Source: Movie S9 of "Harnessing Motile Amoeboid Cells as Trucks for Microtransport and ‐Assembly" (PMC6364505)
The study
The authors put motile cells of the social amoeba Dictyostelium discoideum (AX2 wild type) together with small inert objects and film them, with and without a source of the chemoattractant cAMP.

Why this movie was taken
It is the test with objects much larger than one cell. Cells starved for about 8 h were mixed with flat SU-8 photoresist pieces of several shapes (the outlined shapes; 25 µm thick, about 100-250 µm across). They sit in a buffer droplet on glass under a PDMS cover, with 10 µM caged cAMP. A focused 366 nm laser spot frees cAMP locally; the text places it in the bottom right part of the field. The bright streaks at upper right are not explained in the paper. No fluorescent marker is described; the image is greyscale, single panel, 10x. One image every 30 s; clock in hh:mm, 00:00 to 12:40. Scale bar 200 µm.

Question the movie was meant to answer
What do the cells do over time around a local cAMP source, and does anything happen to the position or orientation of the objects?

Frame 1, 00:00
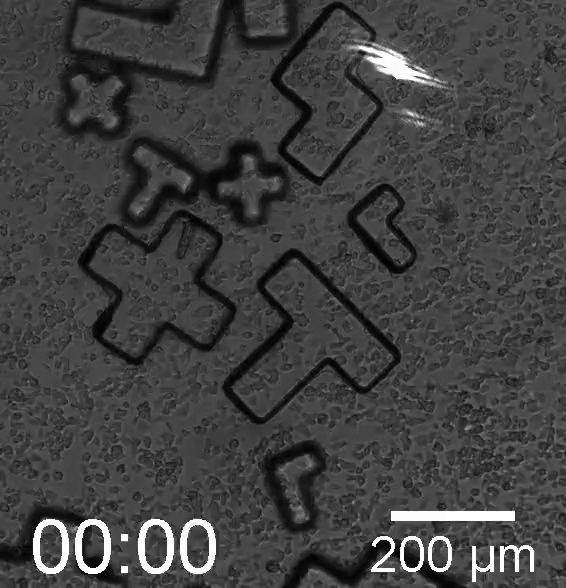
These are Dictyostelium amoebae that starvation has switched from solitary feeding toward aggregation. From other work, cells starved this long carry the cAMP receptor cAR1, which biases Ras and PI3K signalling and Arp2/3-driven actin growth toward the higher concentration, while myosin II contracts the rear. They also secrete cAMP themselves, so a signal can be relayed, and they break it down with phosphodiesterase. Developed cells adhere to one another and can join head to tail in streams. Each crawling cell grips and pulls on whatever it touches, so the experiment asks whether many such forces, aligned by locally uncaged cAMP, add up to move a plate ten or more cell widths across.

At present the population is unaggregated. Cells about 10-15 µm across are scattered over the glass, singly or in small loose clusters, with no streams, mound or shared orientation that would reveal a gradient. Many are compact or irregular, only some elongated. Cells also show through the transparent plates, so some lie beneath or on top of them; one view cannot say which. Sharp and blurred plate outlines suggest different heights, so probably not all plates have equal contact with cells. One still frame cannot show whether cells are already moving or pulling.

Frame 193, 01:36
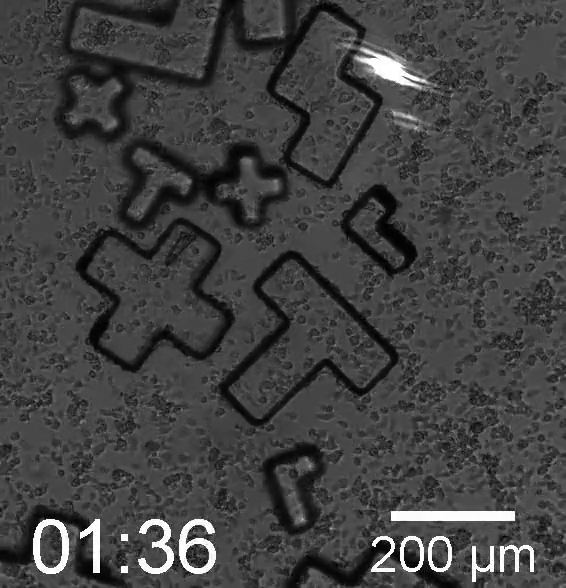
The amoebae are moving from scattered crawling into small adhesive groups. Over these 96 minutes, cells spread over the glass have gathered into many irregular clumps, mostly tens of micrometres across, with more bare glass between them. Clumping becomes clearer from about 00:48 and is strongest to the right of the plates; one compact group also forms on or under the upper-left plate. Local cAMP relay and cell-cell adhesion probably hold such groups together, though random collisions between sticky cells could also contribute. Many scattered foci without streams mean the uncaged cAMP does not yet visibly organise the population.

Some plates are already being displaced. The Z-shaped plate turns gradually by several degrees and the large cross shifts about 10 µm, while the blurred small plates barely move, so field drift alone cannot explain it. The small L now has a thicker, darker edge, perhaps because cells have tilted or lifted it. Unbalanced cell traction is the likely cause, but buffer flow remains possible, and the plates share no common heading.

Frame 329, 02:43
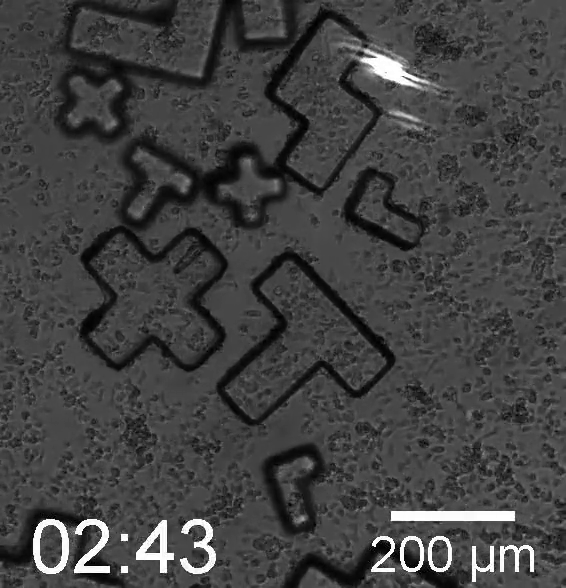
The amoebae are still aggregating around many local centres. Cells in the open area below the large cross gather loosely, rearrange, and by 02:43 hold a compact clump roughly 50 µm across. Other dense groups now lie near the upper-right streaks. Clumps that loosen and re-form suggest that relayed cAMP and reversible adhesion act only over short range. No streams or shared polarity point toward the laser site, so the released cAMP is still not visibly in command.

The small L makes the largest plate movement so far. Between 01:36 and 01:42, as its thick edge starts to thin, it swings about 20° counterclockwise and shifts roughly 30 µm away from the T; after that it only rocks by several degrees. Because swing and settling coincide, release of a temporary tilt probably freed it to move. The other plates mainly turn: the large cross rotates about 10° clockwise, mostly after 02:10, and the Z a few degrees clockwise. The small blurred plates hold still, and opposite rotations argue against uniform flow or drift. Cells pulling unequally at different contact points would produce such torque, though the contacts themselves are not resolved.

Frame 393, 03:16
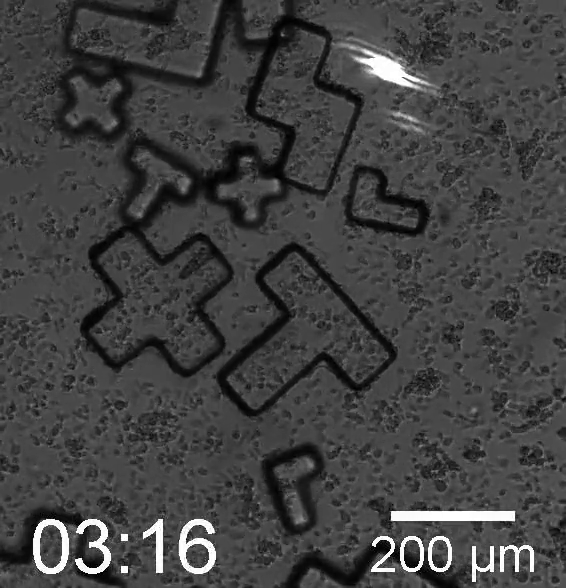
The amoebae now move the plates in larger, uneven steps, probably because the set of cells gripping each plate keeps changing. The Z-shaped plate reverses its earlier clockwise turn, swinging about 15° counterclockwise around its lower end. It moves mostly between 02:54 and 03:00, stalls with a slight return, then turns further by 03:16. The small L's edge thickens again at 03:00, and the plate settles about 15-20° counterclockwise by 03:06. Cells may have lifted one side, easing contact and letting it pivot. Meanwhile the large cross turns several more degrees clockwise and the large T shifts roughly 10-15 µm, while the small blurred plates stay put. Reversals and opposing turns fit shifting, unbalanced traction better than steady flow.

The cells' aggregation remains local and reversible: the clump below the large cross loosens, tightens and ends broader. Dense clumps also sit right of the T, but no streams converge on the laser site, so these turns show no clear guidance by released cAMP.

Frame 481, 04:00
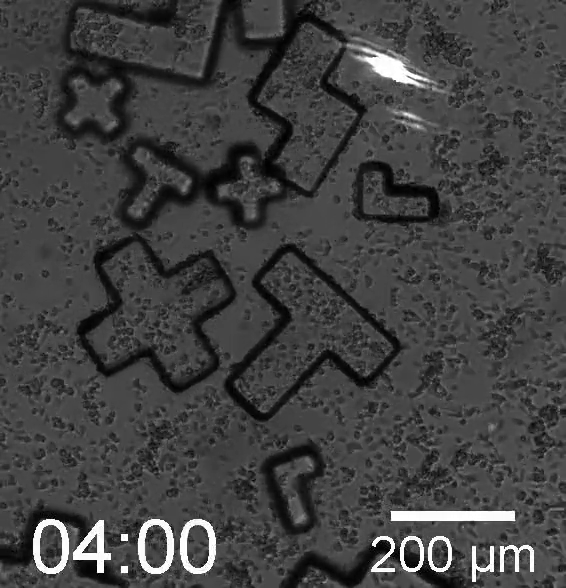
The amoebae keep applying shifting, unbalanced forces to the plates, and the Z reverses once more. It now swings about 10° clockwise, fairly steadily, undoing much of its last turn. The small L rocks further: it swings about 25° counterclockwise by 03:36, then about 15° back by 04:00, ending some 20-25 µm farther toward the streak side. Such rocking fits adhesions being made and lost under a light plate, though the gripping cells are not resolved. The large cross turns another 6-8° clockwise and slides about 20 µm into the open area below it, while the neighbouring T turns about 5° counterclockwise and hardly travels. Separate cell groups could cause this, but cells bridging the narrow gap might couple them. The blurred plates remain still.

Below the cross, the compact clump at 03:24 becomes star-shaped by 03:37, then a loose, elongated, branching group. Its arms may be brief head-to-tail chains, hinting at local relay. Several clumps right of the T also loosen while one gathers beyond the streaks, so no convergence on the laser site is visible.

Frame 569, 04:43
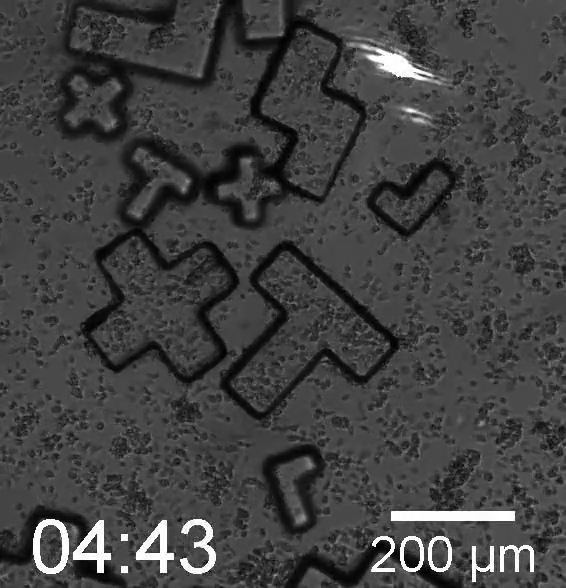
The amoebae probably pivot the small L by regripping it unevenly. The L turns about 45-50° counterclockwise, its largest swing so far, and shifts roughly 25 µm toward the streak side. It barely turns until about 04:12, while its edge is thick, then swings quickly until about 04:24 as that edge thins, and creeps on afterward. This again fits a lifted plate that settles and pivots. During the fast swing the tip of its long arm rises toward a group of clumped cells and meets it by 04:18-04:24; these cells could be pulling, though their grip is not resolved. The Z and large cross also reverse, each turning roughly 4-6° counterclockwise. The T barely moves, so whatever moves the cross is not simply coupled to it.

Aggregation stays local: the branching group below the cross breaks up and a compact clump forms closer to the plate. In the lower right, cells pack into an elongated aggregate about 80 µm long. It lies in the region described for cAMP release and could be an early response, but without streams feeding it, self-organised clumping explains it equally well.

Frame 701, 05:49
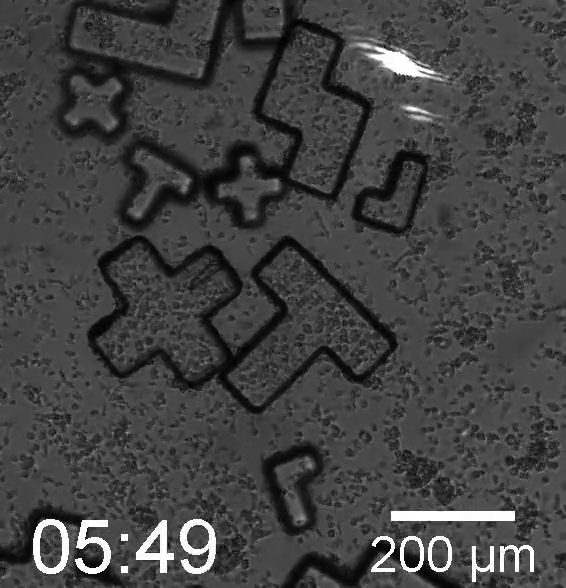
The amoebae continue to turn the small L counterclockwise, by about 25° more, with most of the turn before 05:16 and small back-and-forth swings after that. A dense cell cluster packs against the outer end of its long arm by 04:54-05:06, then loosens, yet cells stay at that end to 05:49. Meanwhile the plate first moves some 25 µm away from the T, then reverses and ends roughly 30 µm nearer the Z. The cells at the arm end keep contact through both movements, so they could pull and later push the plate, but cells beneath it remain equally possible movers.

The Z turns about 5° counterclockwise, then stalls from about 05:28. The large cross shifts some 10 µm and closes its gap with the T by about 05:28. Meanwhile the clump below the cross crawls to its lower arm and merges with the edge by 05:16-05:28. These cells could help pull the plate, but their grip is not resolved. Contact may now couple cross and T mechanically.

The elongated lower-right aggregate has given way to broader, irregular groups, weakening its reading as an early cAMP response. Other clumps below the cross disperse, and no streams form.

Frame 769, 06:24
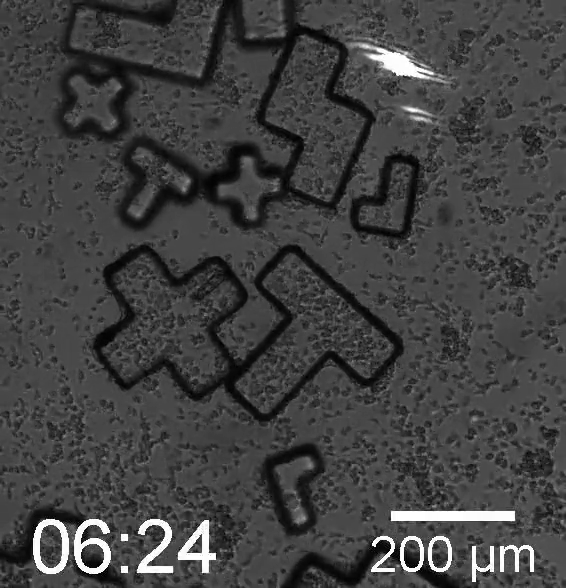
The amoebae now carry the three largest mobile plates the same general way, the first shared heading so far. The large cross travels about 20 µm and the T about 15 µm toward the region described for cAMP release, mostly after 06:07 and with little rotation. They stay in contact, so one could push or drag the other. The Z moves about 15 µm more gradually, roughly toward the T, without touching either, so contact between plates cannot explain everything. The small blurred plates hold still, ruling out field drift. cAMP-biased traction is possible, but one short episode could also be a chance bias in cell pulling.

The small L turns several degrees clockwise by 06:01, then 15° or so counterclockwise by 06:24, so its local torque remains reversible.

A bare strip opens below the cross as it advances, which argues against cells towing it from ahead; cells beneath are likelier movers. Right of the T, clumps loosen and regroup, still without clear streams, so guidance by released cAMP remains unproven.

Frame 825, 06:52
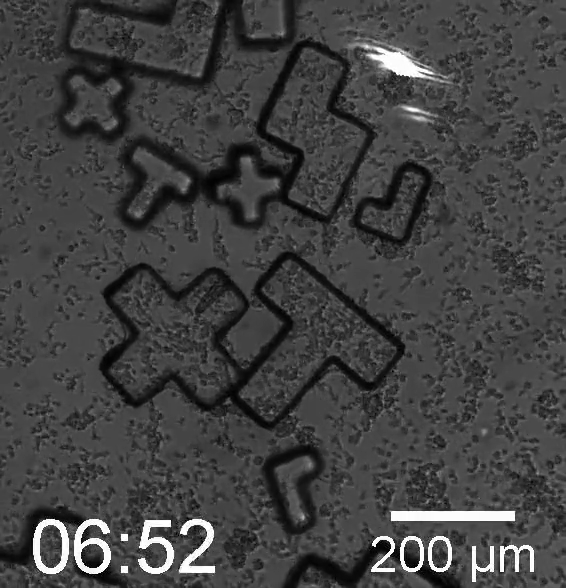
The amoebae extend the shared plate heading, so it now looks less like a brief chance episode. The large cross moves about 20-25 µm, the Z about 20 µm, and the T, now pressed against the cross, about 10 µm, all broadly toward the lower part of the field. The small blurred plates stay put. This suits traction biased toward released cAMP, but the path is only roughly toward the laser site, so slow flow or a slight slope acting on freed plates remains possible. Torque stays individual: the cross turns about 5° counterclockwise while the Z turns a few degrees clockwise. The small L turns about 15° clockwise, mostly after 06:37, undoing its last swing.

Below the cross, many cells stretch into elongated shapes and short chains around 06:37-06:42, probably a polarising response to relayed cAMP. By 06:52, small clumps sit at the T's leading tip and beside the L. These cells could add local pull, but they arrive after movement began. No lasting streams converge on the source.

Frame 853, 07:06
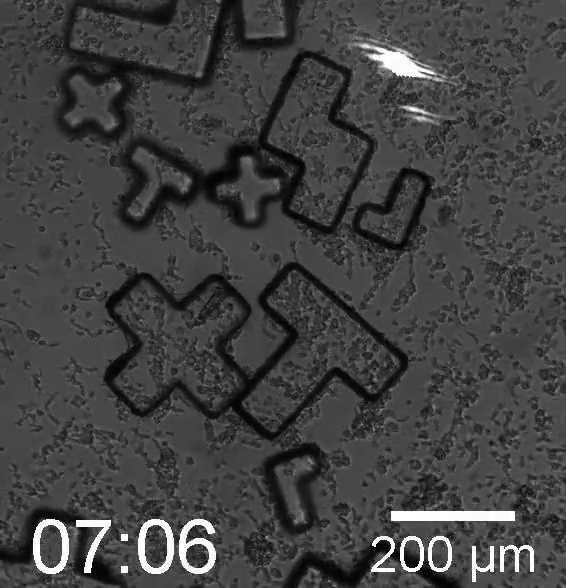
The amoebae now probably pull in a more common direction, since all four mobile plates travel the same way with little rotation. The Z and T each advance about 15-18 µm and the large cross about 12-15 µm toward the lower field. The small L, which until now mainly pivoted, joins them with about 10 µm. Motion is gradual rather than jerky, as expected when many cells share the load. Still, flow or slope could also give such parallel drift to loosely held plates, so the stationary blurred plates do not settle the question.

The cells supply new evidence of polarity: between 06:54 and 07:06 many stretch out, and short files form below the Z and L, several roughly parallel to the plates' path. Below the cross, a loose chain tightens into an elongated clump by 07:03. Head-to-tail following under relayed cAMP is the likely cause. These files remain short and separate, so they do not establish the laser site as their target. The clump at the T's tip keeps pace with it, either pulling or being pushed.

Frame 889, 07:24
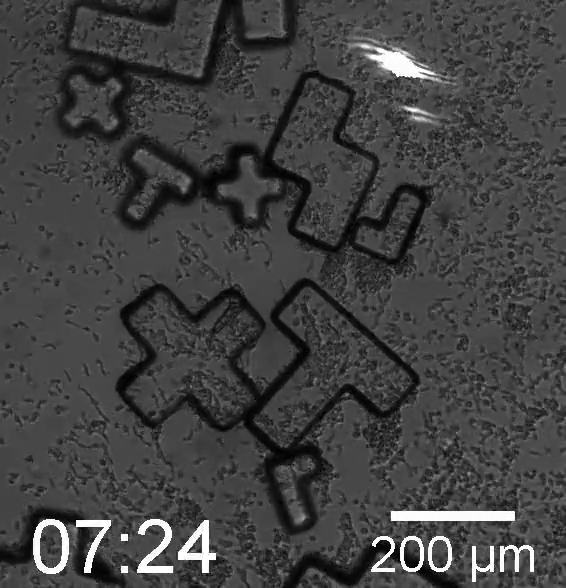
The amoebae are probably now pulling the plates harder or in closer agreement. The Z and T each advance about 30-33 µm, the large cross about 25-30 µm and the small L about 24 µm, faster than in the last interval, while none turns more than a few degrees. Headings differ: cross and T go obliquely toward the lower right, the Z almost straight down, the L down and slightly back toward the Z, which it touches by 07:24. Such inward-slanting paths fit local guided traction better than uniform flow, though they do not meet at one point.

The cells seen through the plates rearrange too. From about 07:15, those in the cross thin out in its upper-left and lower-left arms and crowd into its right-hand arms, and a dense band forms within the T. Chemotaxing cells carrying the plates would shift forward like this, but whether they lie beneath is unresolved. The T reaches the still-immobile blurred L, which may obstruct it. Outside, the clump below the cross loosens again, and no stream reaches the laser site.

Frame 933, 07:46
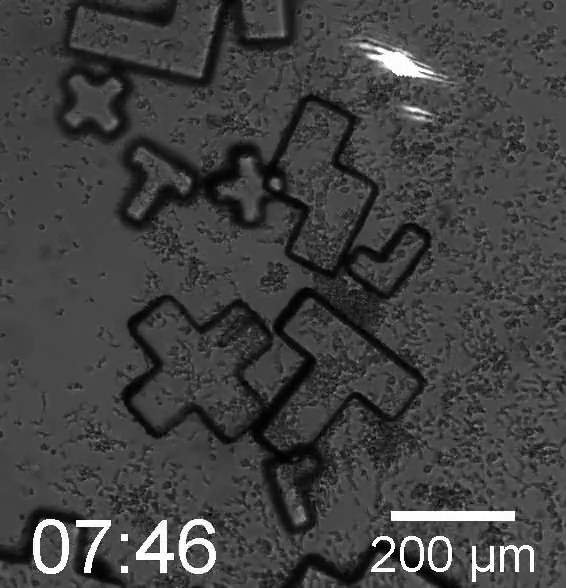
The amoebae respond in a brief, shared burst of polarity. Around 07:27-07:34 cells stretch out beneath or on the cross and T and form files above the cross and beside the small L, several leading toward the dense group below the Z and L. By 07:42 most files have broken into rounded or scattered cells. Such switching fits a relayed cAMP wave passing through, though cAMP itself is not seen.

The Z advances about 40 µm and the small L about 50-55 µm, both toward this group, which packs into a darker mass against the T; the L also turns about 12° clockwise, mostly after 07:42. The mass may therefore be a cell-made cAMP source competing with the laser, or be partly swept together by the plates. The cross moves only about 20 µm. The T gains about 15 µm, nearly all before 07:36, then stalls and starts to turn counterclockwise while its stem tip meets the stationary blurred L. That plate probably blocks or catches it, and the touching cross may be held back too. Unequal speeds argue against simple uniform flow.

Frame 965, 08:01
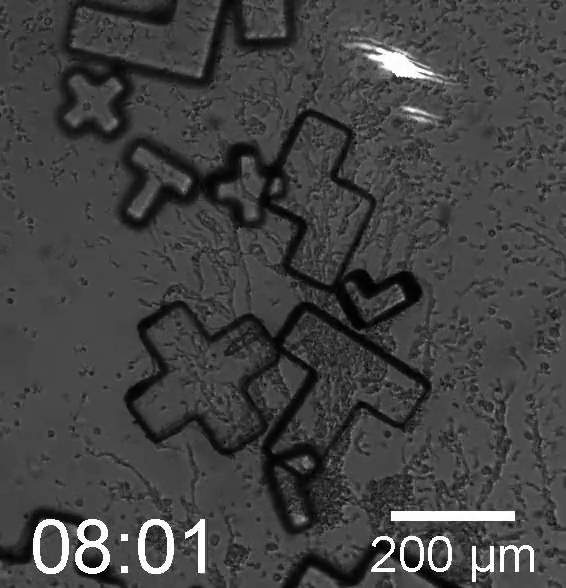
The amoebae now form true streams, so relayed cAMP is probably coordinating cells over hundreds of micrometres. Loose cells elongate from about 07:51, and by 07:57-08:01 they have joined head to tail in long, wavy files between the Z and cross, right of the T and below the cross. Most slant or run toward the region below the T, where cells spread as flat, dense sheets. This is the best evidence so far for guidance toward released cAMP, although the sheets could themselves be secreting the attractant.

The dense mass between Z and T dissolves as aligned cell rows fill the T, so it was probably cells in transit rather than a lasting rival source.

The Z and T move about 20-25 µm the same way and the cross somewhat less. The T turns about 5° counterclockwise and the touching cross about 6° clockwise, as expected if contact makes them pivot against each other. The small L travels about 55 µm and turns about 25° clockwise; its thickened edge suggests tilting. The T moves on with its tip now overlapping the stationary blurred L, so that plate is not the simple block I proposed.

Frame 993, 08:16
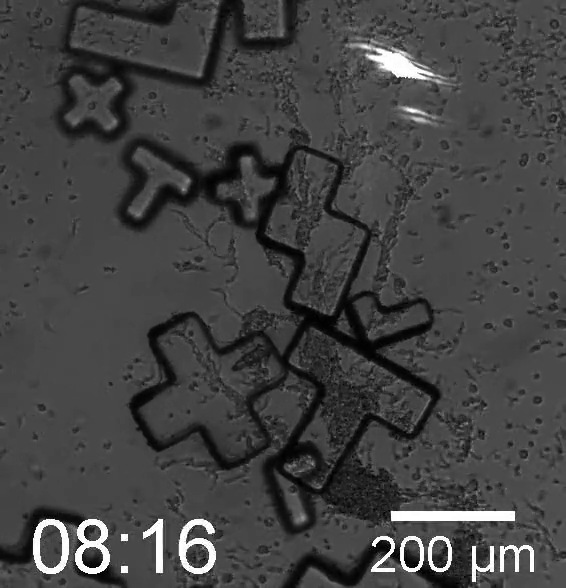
The amoebae are now aggregating in earnest, probably because local cAMP and relayed cAMP reinforce each other. The loose sheets below the T join and pack into one dense mass about 120 µm wide by 08:12-08:16, fed from the open side by a thin stream and facing a crowded cell band within the T. Streams around the Z become fewer and thicker, as expected when head-to-tail adhesion draws cells together, while the files below the cross break into short elongated cells by 08:09. The mass lies roughly toward the laser site, but it could now be its own attractant source.

The Z advances about 50-55 µm, fastest after 08:06, turning a few degrees counterclockwise until it meets the T. The L follows by about 35 µm and loses its thick edge by 08:06, consistent with settling. The T and cross move only about 20-25 µm, and the cross turns about 5° clockwise. Cells largely leave the cross's left arms, so fewer, unevenly placed cells may explain its slower, twisting motion.

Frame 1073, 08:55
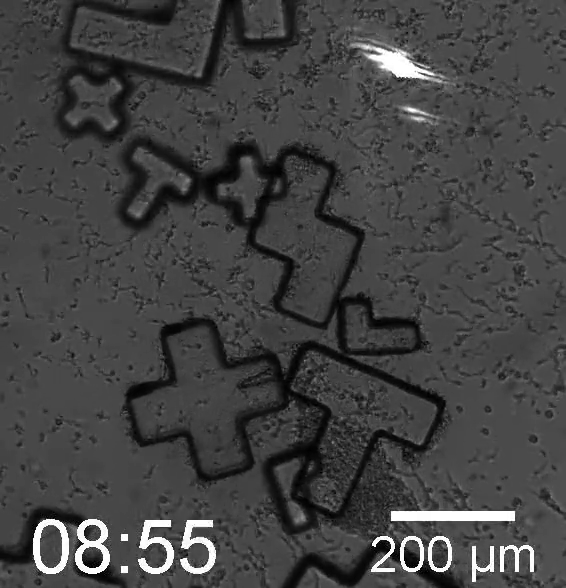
The streams proved short-lived: the cells have largely switched from collective aggregation back to individual crawling. Most files dissolve by 08:22, and by 08:36 elongated single cells point in many directions over formerly bare glass. Falling cAMP from degradation, depleted caged compound or reduced uncaging is a probable cause, but none is visible. Only the mass beside the T's stem persists, joined to a carpet within the stem, and even that thins by 08:55. My "aggregating in earnest" therefore overstated its stability.

Plate transport splits accordingly. The cell-rich T advances 30-40 µm, mostly after 08:42, while the emptied Z drifts about 15-20 µm sideways over the edge of the stationary small cross. This supports cells at the plate's face as movers. The small L turns about 40° clockwise by 08:36, then swings back roughly 20° after 08:49. The cross, nearly cell-free inside, turns 10-15° clockwise in that same late step, so the advancing T, touching its arm, probably dragged it round, although cells fringe its edges.

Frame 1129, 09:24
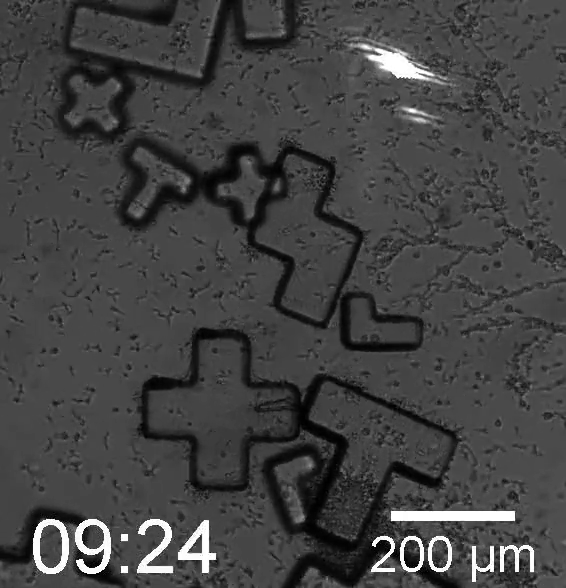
The amoebae in the T still move their plate, while cells on the open side aggregate again. The T advances about 55 µm until about 09:15, then nearly stops. Its bar empties as a dense carpet shifts toward the stem tip and cells crowd ahead of it, so traction probably came from cells in the stem. The stall may mean that these cells lost a common direction, or that the crowded cells and the plate at the lower edge block the way.

The Z and small L, with few visible cells, hardly move, again linking transport to cell cover. The almost empty cross turns 10-15° clockwise and shifts about 25-30 µm, stopping together with the T, which strengthens the case for dragging through contact.

From about 09:00 new branching streams grow right of the Z and L, so my "switch back to individual crawling" was only a pause there. Relayed cAMP probably renewed them. Many lead toward the open edge rather than the T, suggesting a competing centre outside view. Cells left of the plates stay scattered.

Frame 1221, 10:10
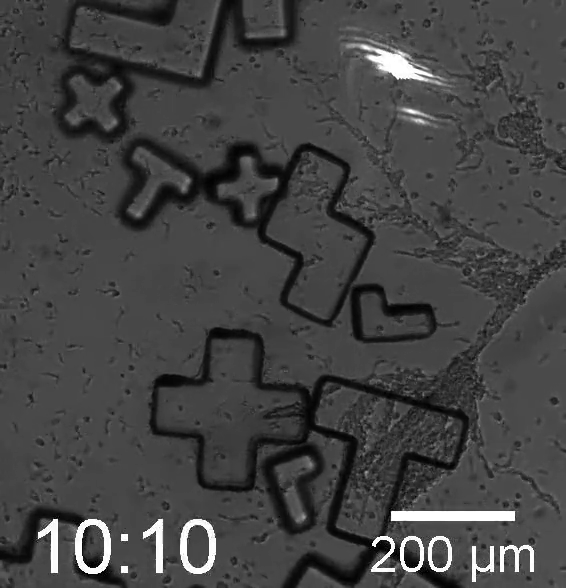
The amoebae that carried the T turn back, and the plate changes course with them, probably because a stronger relayed cAMP source on the open side now outcompetes the one that drew them into the stem tip. By 09:46 the stem carpet loosens into parallel files running back into the bar. These join a branching stream by 09:54, and by 10:10 it is a thick cord reaching the open edge, while the stem tip empties. The cord supports my suggested competing centre outside view, though cells crowded at the bar's edge could also be arriving from it.

The T does not retrace its path. It slides about 25 µm toward the open side, almost at right angles to its earlier course, and turns about 8° counterclockwise from about 09:42, so its loaded bar end swings some 35 µm toward the cord. Cells and plate changing course together is good evidence for cell traction, against steady flow or slope, but not for guidance by the laser.

The cross follows by 15-20 µm as the T moves away, so adhesion or bridging cells may couple them. The sparsely populated Z and small L also shift about 15-20 µm toward the streams, so visible cell cover alone does not predict movement.

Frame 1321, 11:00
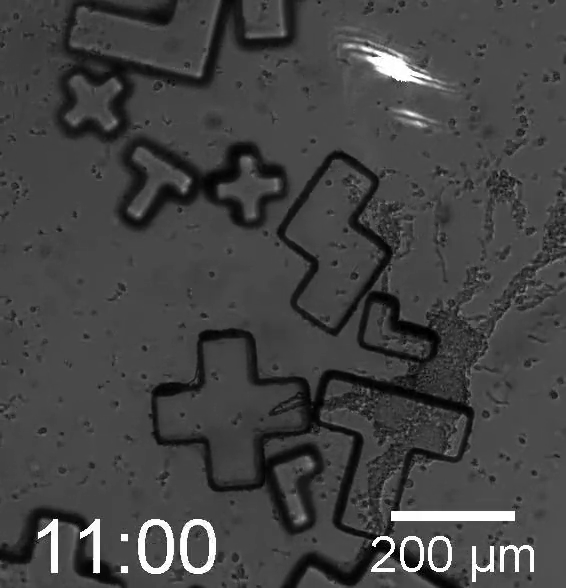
The amoebae break up the thick cord, so the competing centre I placed outside view no longer draws most of the visible cells. Cells in the cord pull together into two compact masses by 10:27, one beside the T's bar and one farther up. The upper mass then loosens into radiating cells, shifts toward the T and joins the other by 11:00, with loose streams from the open side. Local cAMP relay probably lets nearby centres form, compete and fuse; the laser's part stays unclear.

The Z moves roughly 30 µm toward the streams and turns about 8° clockwise. Its upper arm, crossed by a stream early on, moves most, supporting traction there. The small L turns about 15-20° clockwise, mainly between 10:30 and 10:36, just as elongated cells fan out from the lower mass and wrap the tip of its long arm. The tip swings down onto that mass, so these cells are good candidates for pulling it, though their grip is not resolved. Cells within the T spread both along the stem and across the bar, and the plate shifts only 10-15 µm, as expected if their pulls partly cancel. The nearly empty cross turns about 8° counterclockwise, perhaps through contact with the T.

